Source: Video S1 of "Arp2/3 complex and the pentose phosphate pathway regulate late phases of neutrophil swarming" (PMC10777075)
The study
The authors adapt a "swarming-on-a-chip" assay, in which heat-killed Staphylococcus aureus (HKSA) particles are printed as small round spots on thin glass coverslips, so that live neutrophils can be filmed by confocal microscopy and single cells and their contents examined.

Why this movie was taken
It is part of the basic description of the adapted assay, with no drug treatment mentioned. The cells are primary neutrophils isolated from the bone marrow of Lifeact-GFP mice. Lifeact-GFP labels filamentous actin and is shown as a "glow" heatmap, from dark red (dim) to yellow-white (bright). The HKSA spot, 30 µm wide, is labelled as cyan; it may not be visible in every frame. Single panel, opening with a title card. Each frame is a projection of 8 confocal slices (6.26 µm deep), at 3.7 frames/min (about 16 s apart). Clock in min:s; the last frame reads 27:54. Scale bar 10 µm.

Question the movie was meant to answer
On this thin-glass version of the chip, how do the neutrophils move and distribute themselves relative to the particle spot over time?

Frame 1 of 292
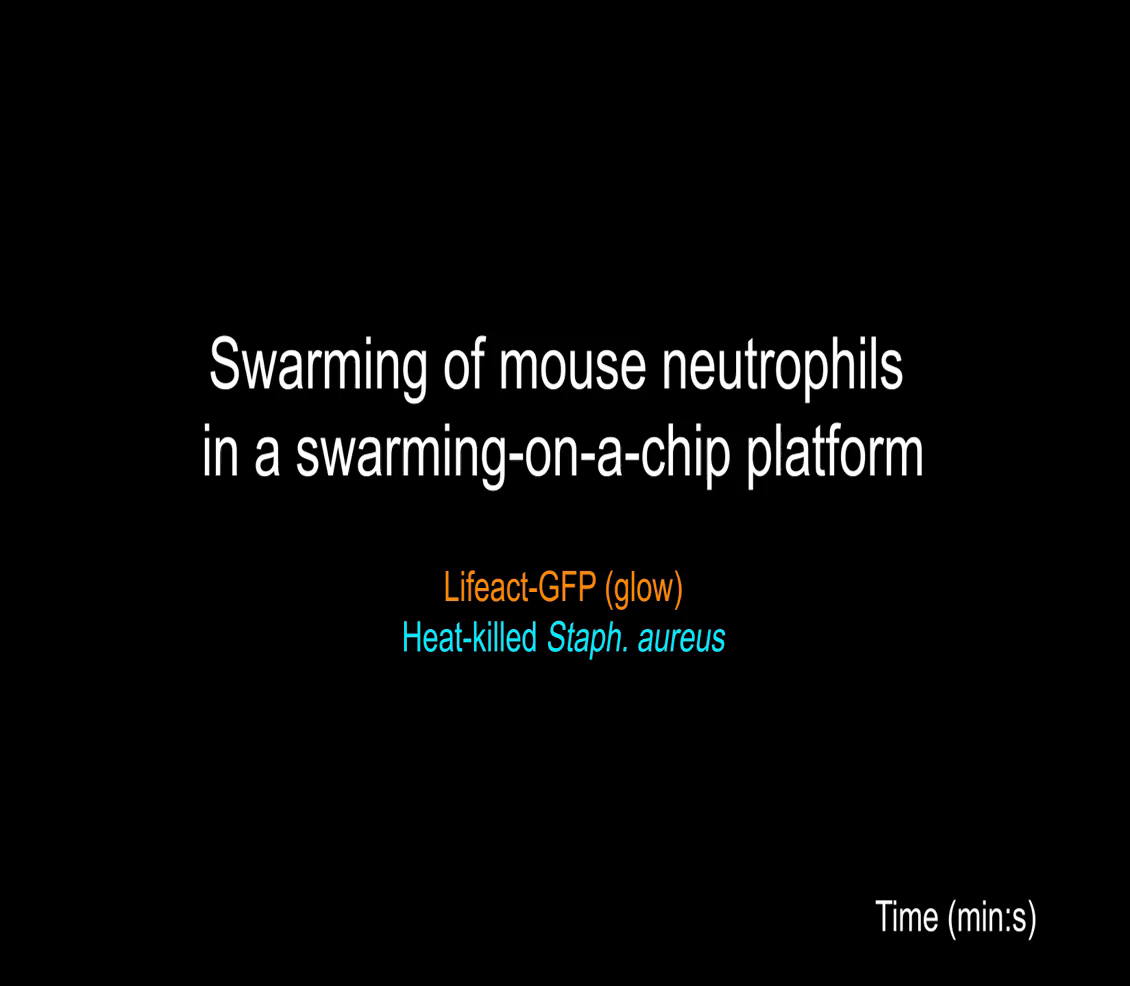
The system is a population of mouse bone-marrow neutrophils meeting a fixed, 30 µm patch of heat-killed *Staphylococcus aureus*. The particles cannot grow or flee, but their surface molecules can still be recognised and engulfed. In other work, the first neutrophils to contact such a target release attractants, notably the lipid LTB4, which recruit more neutrophils that release more in turn. This relay turns scattered searching into directed swarming and a dense cluster, and receptor desensitisation is among the brakes known to limit it.

Each neutrophil crawls by polymerising actin into a protrusive front while myosin contracts its rear. Lifeact-GFP binds filamentous actin, so its signal should report both cell position and where actin is concentrated, such as leading edges or phagocytic cups, although cells stacked within the projected slices will also look brighter.

The experiment asks whether neutrophils on thin glass head for the spot, how they arrange themselves on and around it, and whether they stay. With no drug mentioned, this should be the cells' baseline behaviour. The opening frame is only a title card naming the two labels, with no neutrophils or particles in view, so the starting state, including whether any cells have already reached the target, remains unknown.

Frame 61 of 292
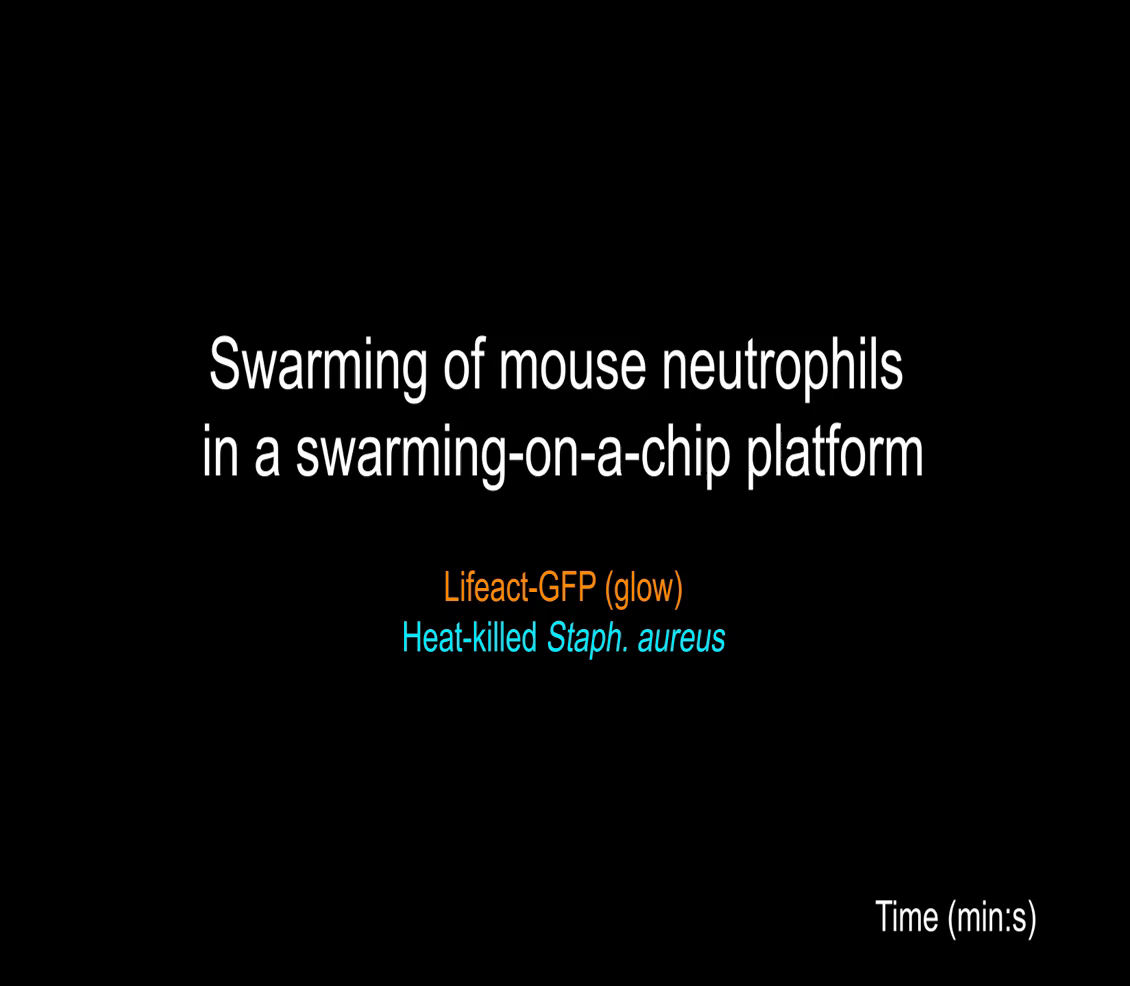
The neutrophils and the *S. aureus* spot have still not come into view: the title card is unchanged through this frame, so it says nothing about how the cells move or whether a swarm has begun. No experimental time can be counted here either, because the clock has not started. The recording's 27:54 at about 16 s per image amounts to only about 104 time points, far fewer than 292 video frames, so neutrophil speeds and arrival times will have to be read from the on-screen clock.

The first image of cells will matter because it will show whether neutrophils are still scattered or already on the target. If some are already there, the earliest contact, and any first release of attractant, would have happened before filming began.

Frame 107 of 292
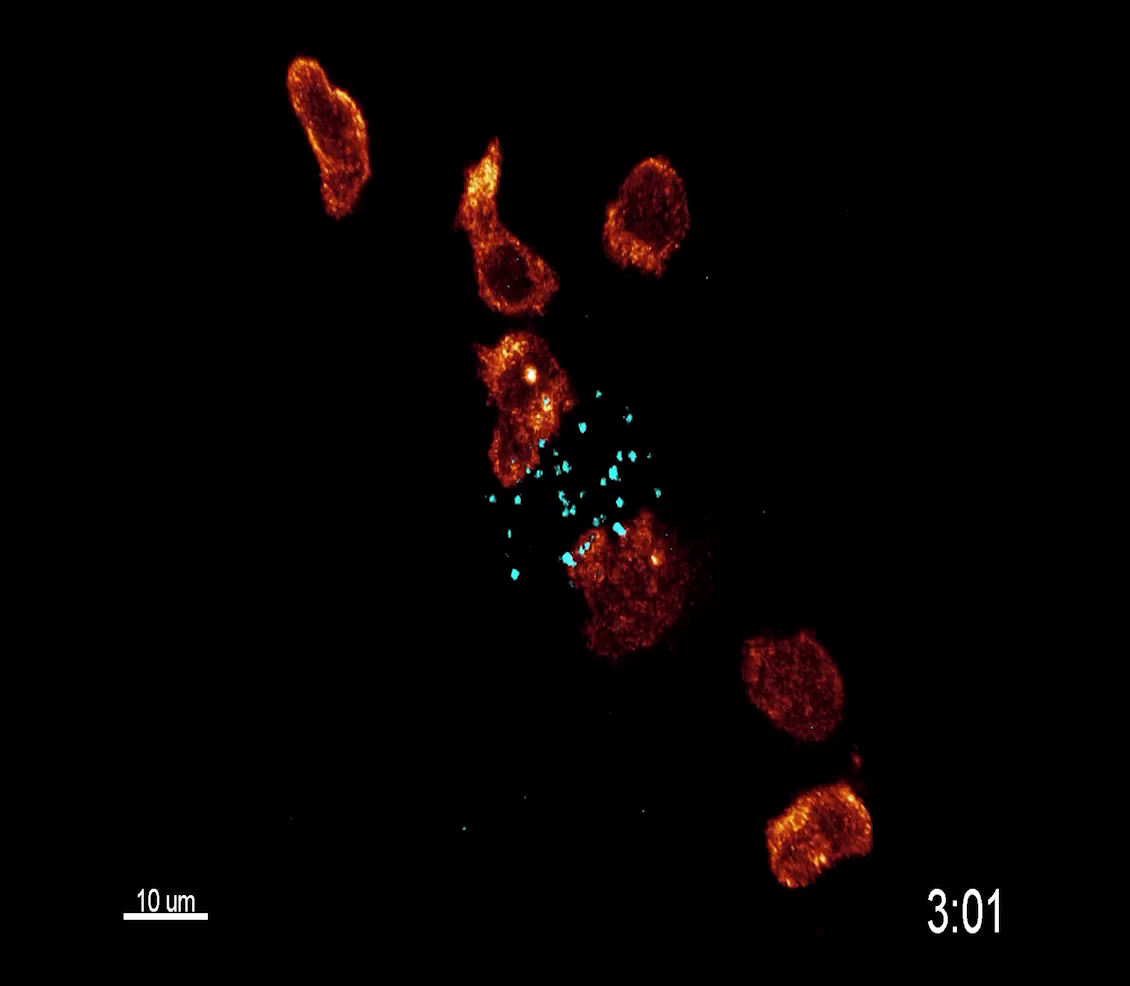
Neutrophils are converging on the *S. aureus* spot and beginning to handle its particles. One cell was already on the target at 0:00, so first contact predates the recording and an attractant relay could already be running. It spreads a dim sheet to one side by 1:06 and has mostly drawn it in by 3:01, although a second, overlapping cell cannot be excluded. The other cells began rounded, with cortical actin rings. The nearer of two paired neutrophils crept forward until 1:06, then polarised and sped up to roughly 5 µm/min, reaching the spot's edge by 3:01.

Inside this new arrival, intense Lifeact-GFP foci sit exactly where two particles lay earlier. This fits actin assembling around captured particles, probably phagocytic cups, though uptake is not yet proven.

The next neutrophil follows almost in line, its broad body toward the spot and an actin-rich, narrow tail behind, probably a contracting uropod. Cells on the opposite side also move inward, which favours attraction over a shared drift. Whether LTB4 from engaged cells or bacterial cues guide them cannot be told here.

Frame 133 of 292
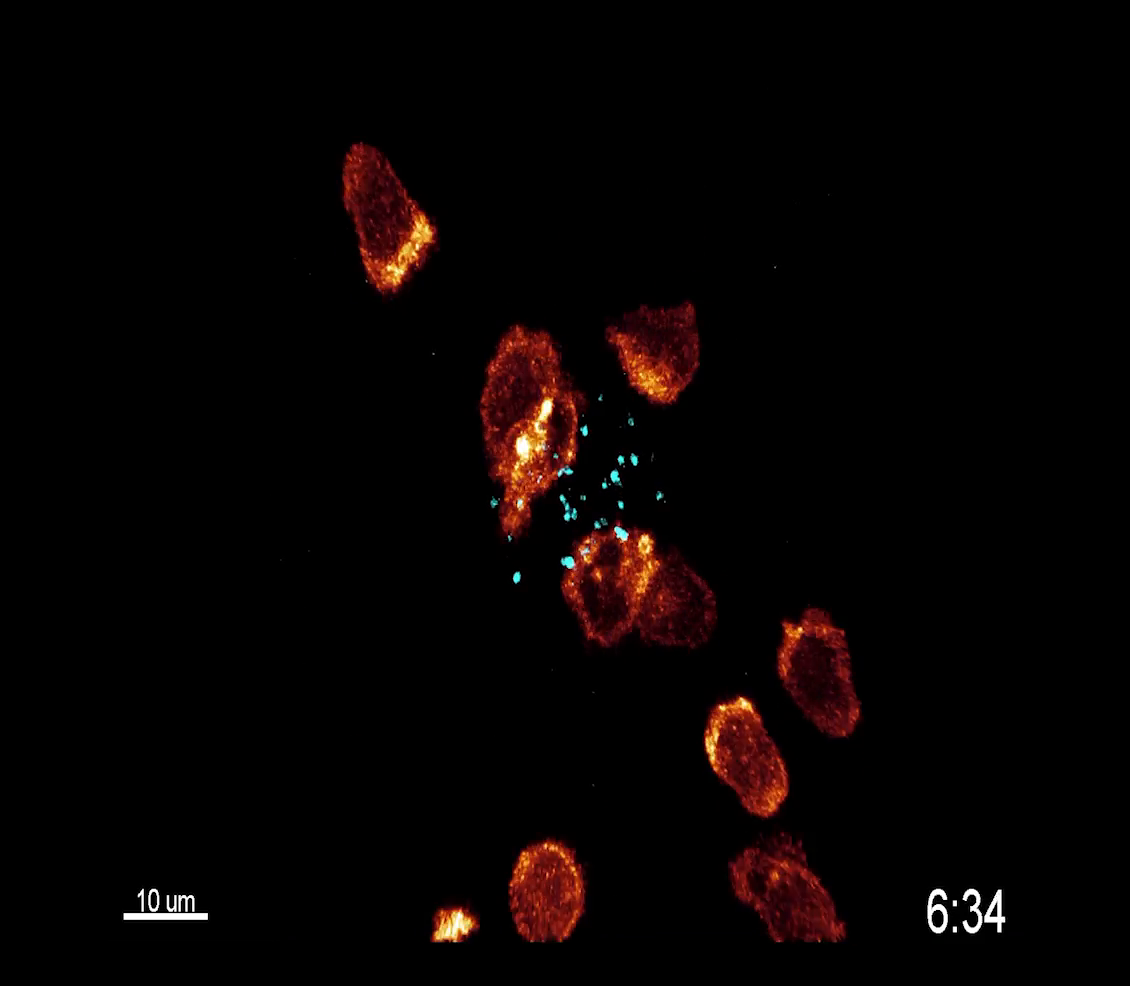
The neutrophils are gathering in small clusters at the rim of the *S. aureus* spot, where the early arrivals stop and handle particles. In the first arrival, Lifeact-GFP foci multiply from about two to several by 4:06. Some resolve into actin rings around individual particles, strengthening the reading of phagocytic cups or freshly enclosed phagosomes, though projection cannot prove closure.

The follower retracts its tail, touches this feeding cell by 4:06, then reshapes and presses against or over it by 6:01. On the opposite side, another neutrophil covers about 10 µm in 65 s to join the cell there. Actin brightens at both contacts, suggesting local cortical assembly, although overlapping cells would add signal.

More neutrophils enter from beyond the field. The two still approaching past the first cluster carry actin mainly on the side facing the spot, as expected for leading fronts. This continued inward recruitment fits a relay without identifying its signal. The spot's centre remains largely unoccupied.

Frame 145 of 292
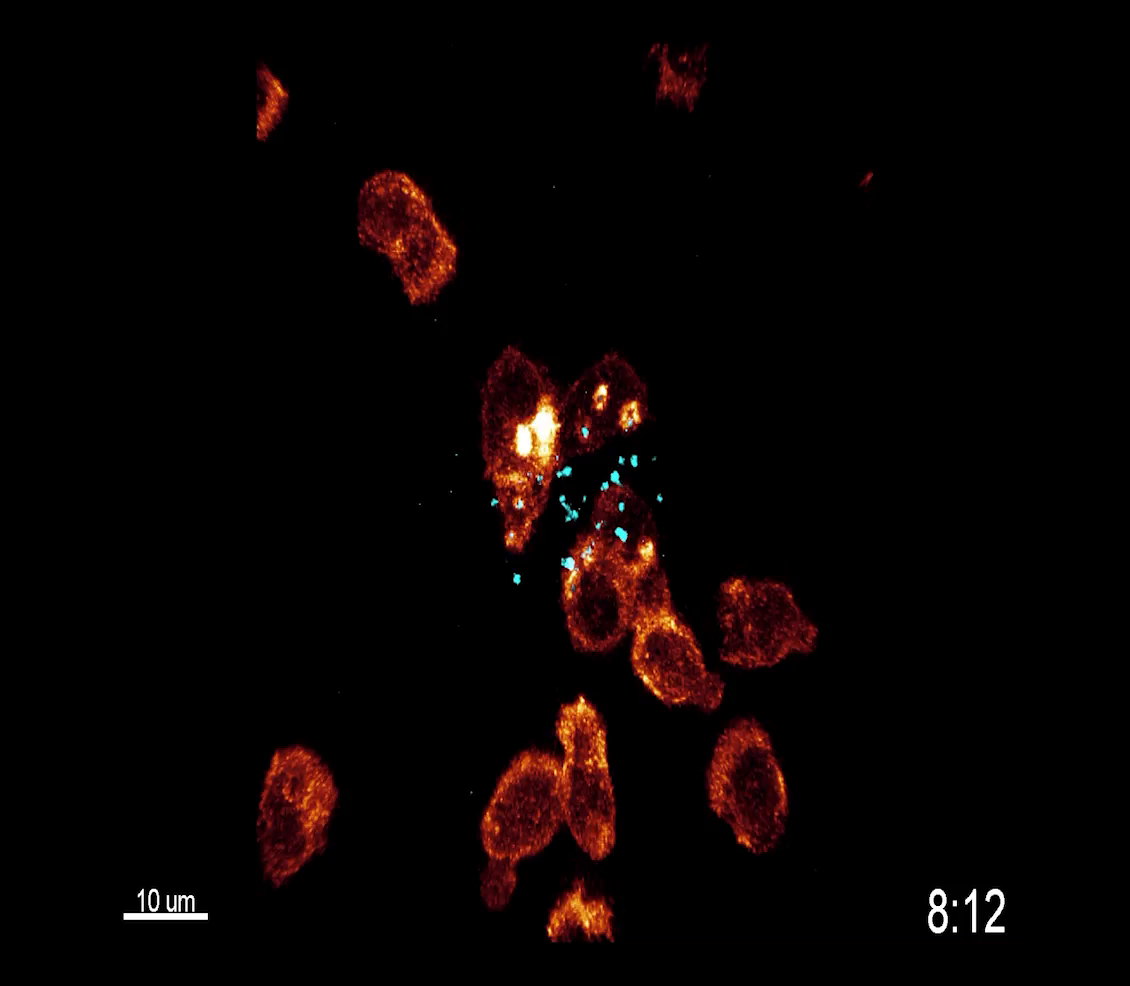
Recruitment is accelerating, and arriving neutrophils switch quickly from crawling to particle handling. The nearer cell beyond the first feeding pair reaches the rim by about 7:07 and touches that pair by 7:39. By 8:12 it holds two intense Lifeact-GFP foci, one ring-like, where particles lay, so local actin assembly follows contact within about a minute, consistent with phagocytosis. Foci in the first cluster also intensify, though overlap may contribute.

Opposite, the second neutrophil of the other pair narrows and pushes a dim lobe over particles, so the centre is beginning to be occupied. Another cell docks behind it, its bright front fading as it makes contact.

Farther out, a nearly round cell builds an actin cap facing the spot within 16 s, then advances its front about 12 µm by 8:12. Such rapid, oriented polarisation suggests a strengthening attractant, but its identity remains unknown. Recruitment is uneven: the farther neutrophil beyond the first pair loses its bright front and progresses little, perhaps repolarising.

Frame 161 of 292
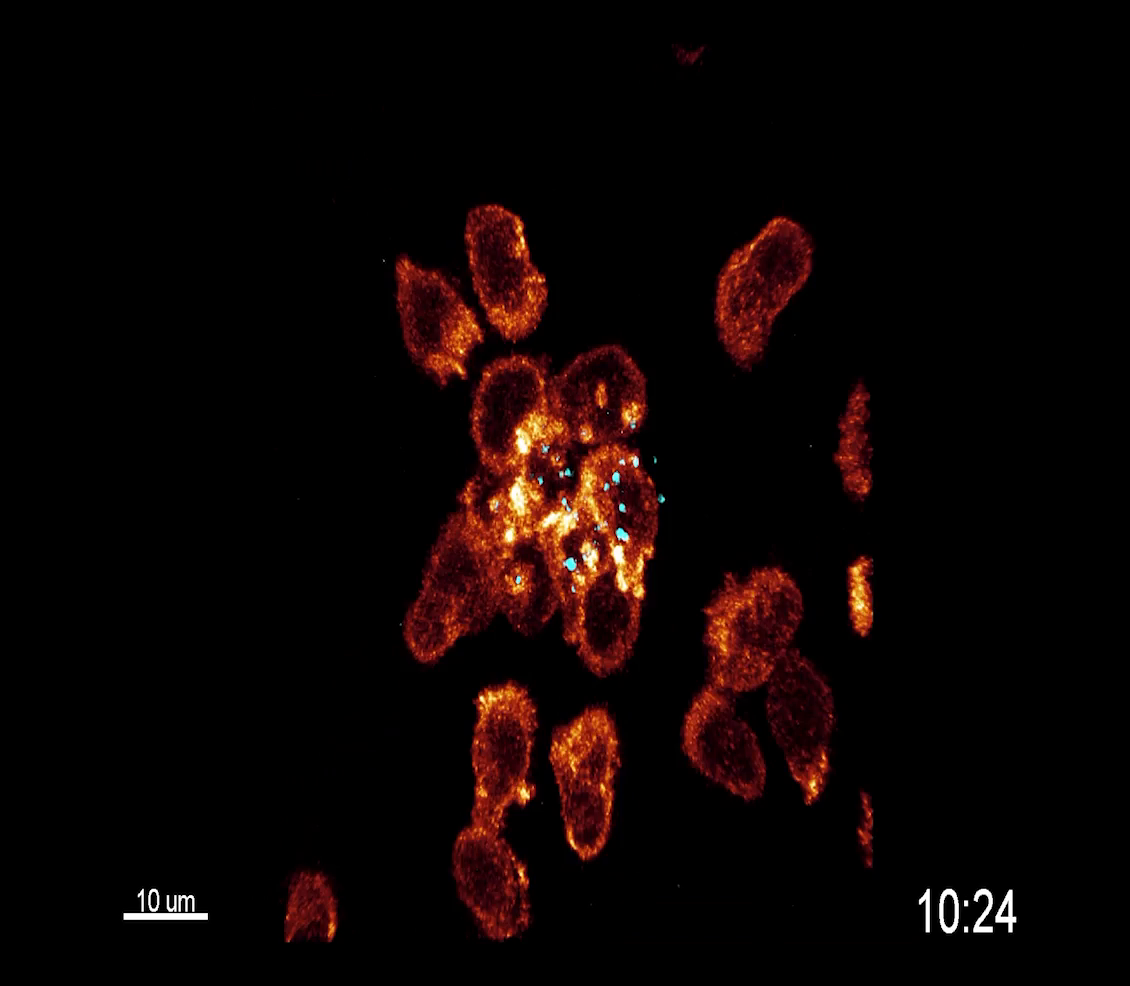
The neutrophils now join their separate clusters into one swarm that covers most of the *S. aureus* spot. The closely paired cells advance about 9 and 13 µm in 66 s and arrive by 9:18. They stand side by side with earlier arrivals, actin-rich fronts inward and narrow tails outward. By 9:51 cells bridge the two sides, and by 10:24 one spreads over particles in the formerly open centre. A rounded, weakly polarised cell also elongates into the swarm between 9:51 and 10:24.

In the first feeding cell, the largest Lifeact-GFP foci shrink, while new foci appear among later arrivals. This probably reflects actin disassembling from completed phagosomes as others form, though overlap adds brightness.

Recruitment continues: two newcomers approach behind broad actin-rich fronts, and the stalled neutrophil beyond the first pair resumes its advance. Attraction is not universal. Cells at one flank dim and shift outward, so local cues, desensitisation or competing contacts may override the pull.

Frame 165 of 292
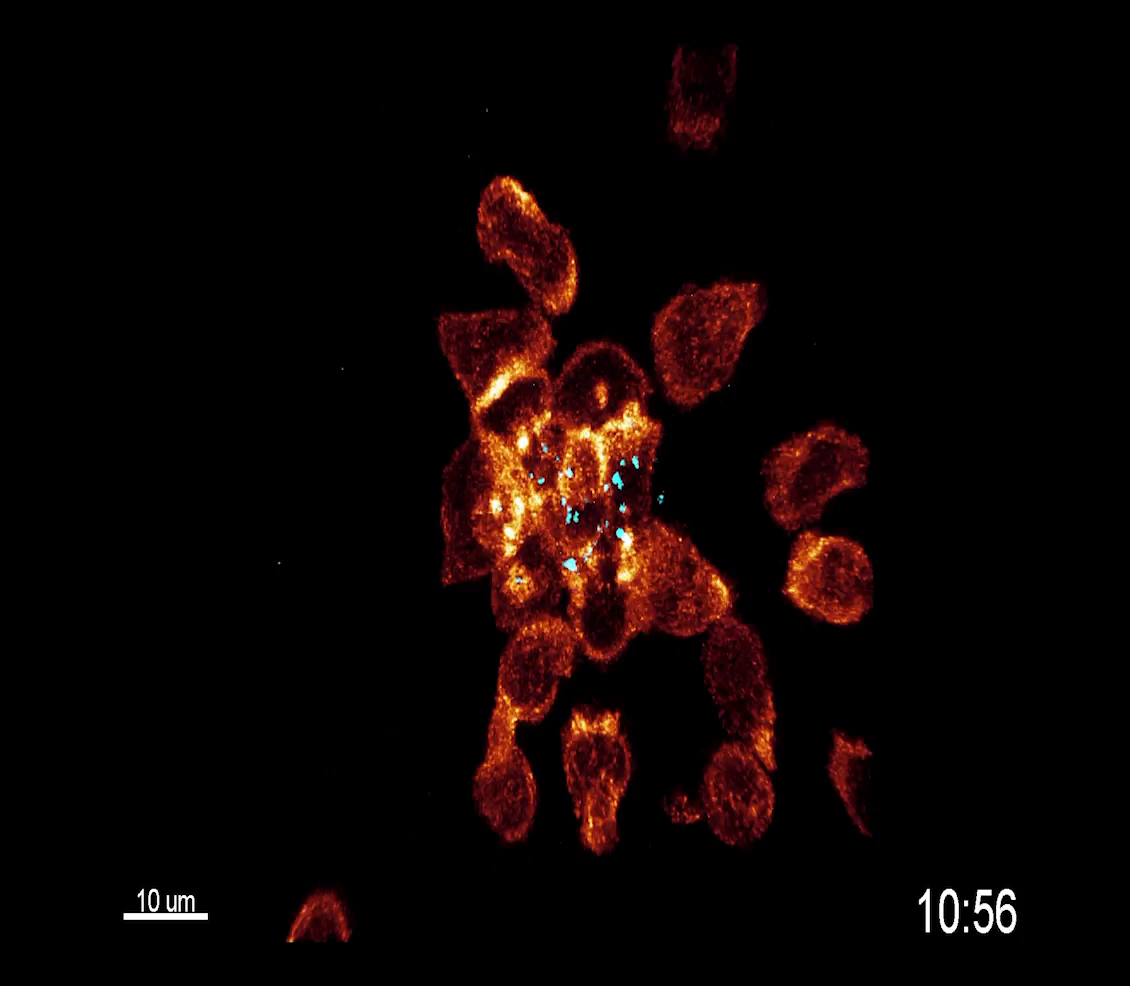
Recruitment from nearly every side is tightening the swarm. One of the bunched flank neutrophils crosses about 9 µm in 32 s and docks at the rim. At roughly 17 µm/min, it moves well above the first tracked arrival's 5 µm/min, suggesting a stronger cue, better polarisation, or both. Its companion follows with actin concentrated in the trailing end, probably a contracting uropod, while the third hangs back. The flank's earlier outward shift was therefore not a lasting loss of attraction for all cells.

Opposite, a newcomer presses its front against or over a neutrophil already at the rim, forming an intense actin band at their contact. A leading edge pushing against a crowded neighbour could produce this, though overlap adds signal. Another cell reaches the swarm while its stretched tail stays close to its follower.

More neutrophils enter from beyond the field. Particles remain visible among actin-rich cells, so gathering has outpaced any clearance.

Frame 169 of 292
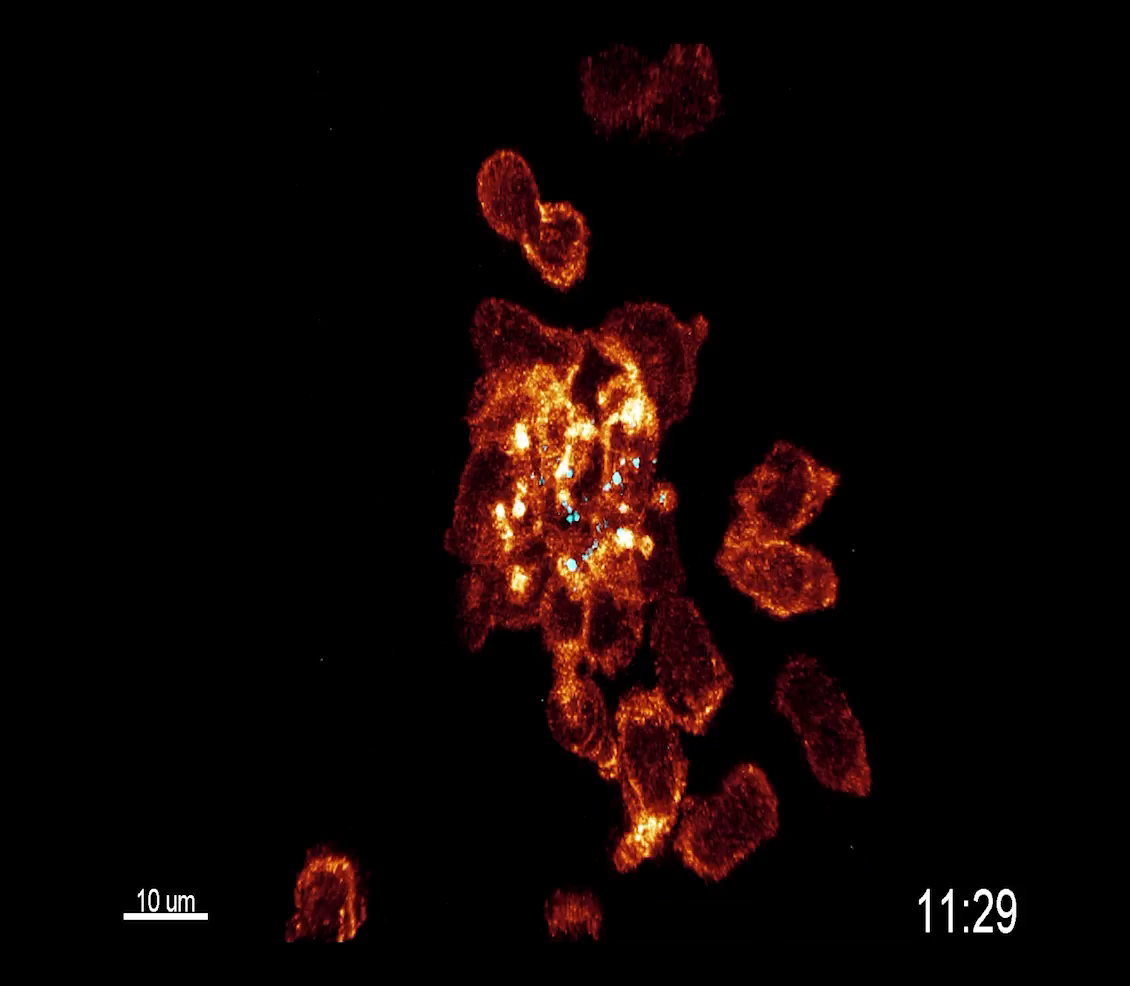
The swarm is growing by docking whole cells while its members keep capturing particles. Within 33 s, neutrophils on several sides close in: one covers about 6 µm and joins the rim, and two on another flank advance about 5 µm, coming into contact with each other. Below the swarm, arriving cells line up almost front to tail, one with intense Lifeact-GFP at its narrow rear, probably a contracting uropod. Individual identities in that crowd are uncertain, so speeds there cannot be read.

An outlying particle that lay bare beside the swarm is now encircled by a small actin ring at the cluster's edge, the clearest view yet of a probable phagocytic cup. Foci elsewhere brighten, and some particle signals fade beneath them, fitting continued uptake, although overlapping actin could mask particles.

The strong actin band at the crowded contact has dispersed, so that pushing was transient. Beyond it, an elongated neutrophil pinches in at its waist and makes no inward progress, while more neutrophils enter farther out.

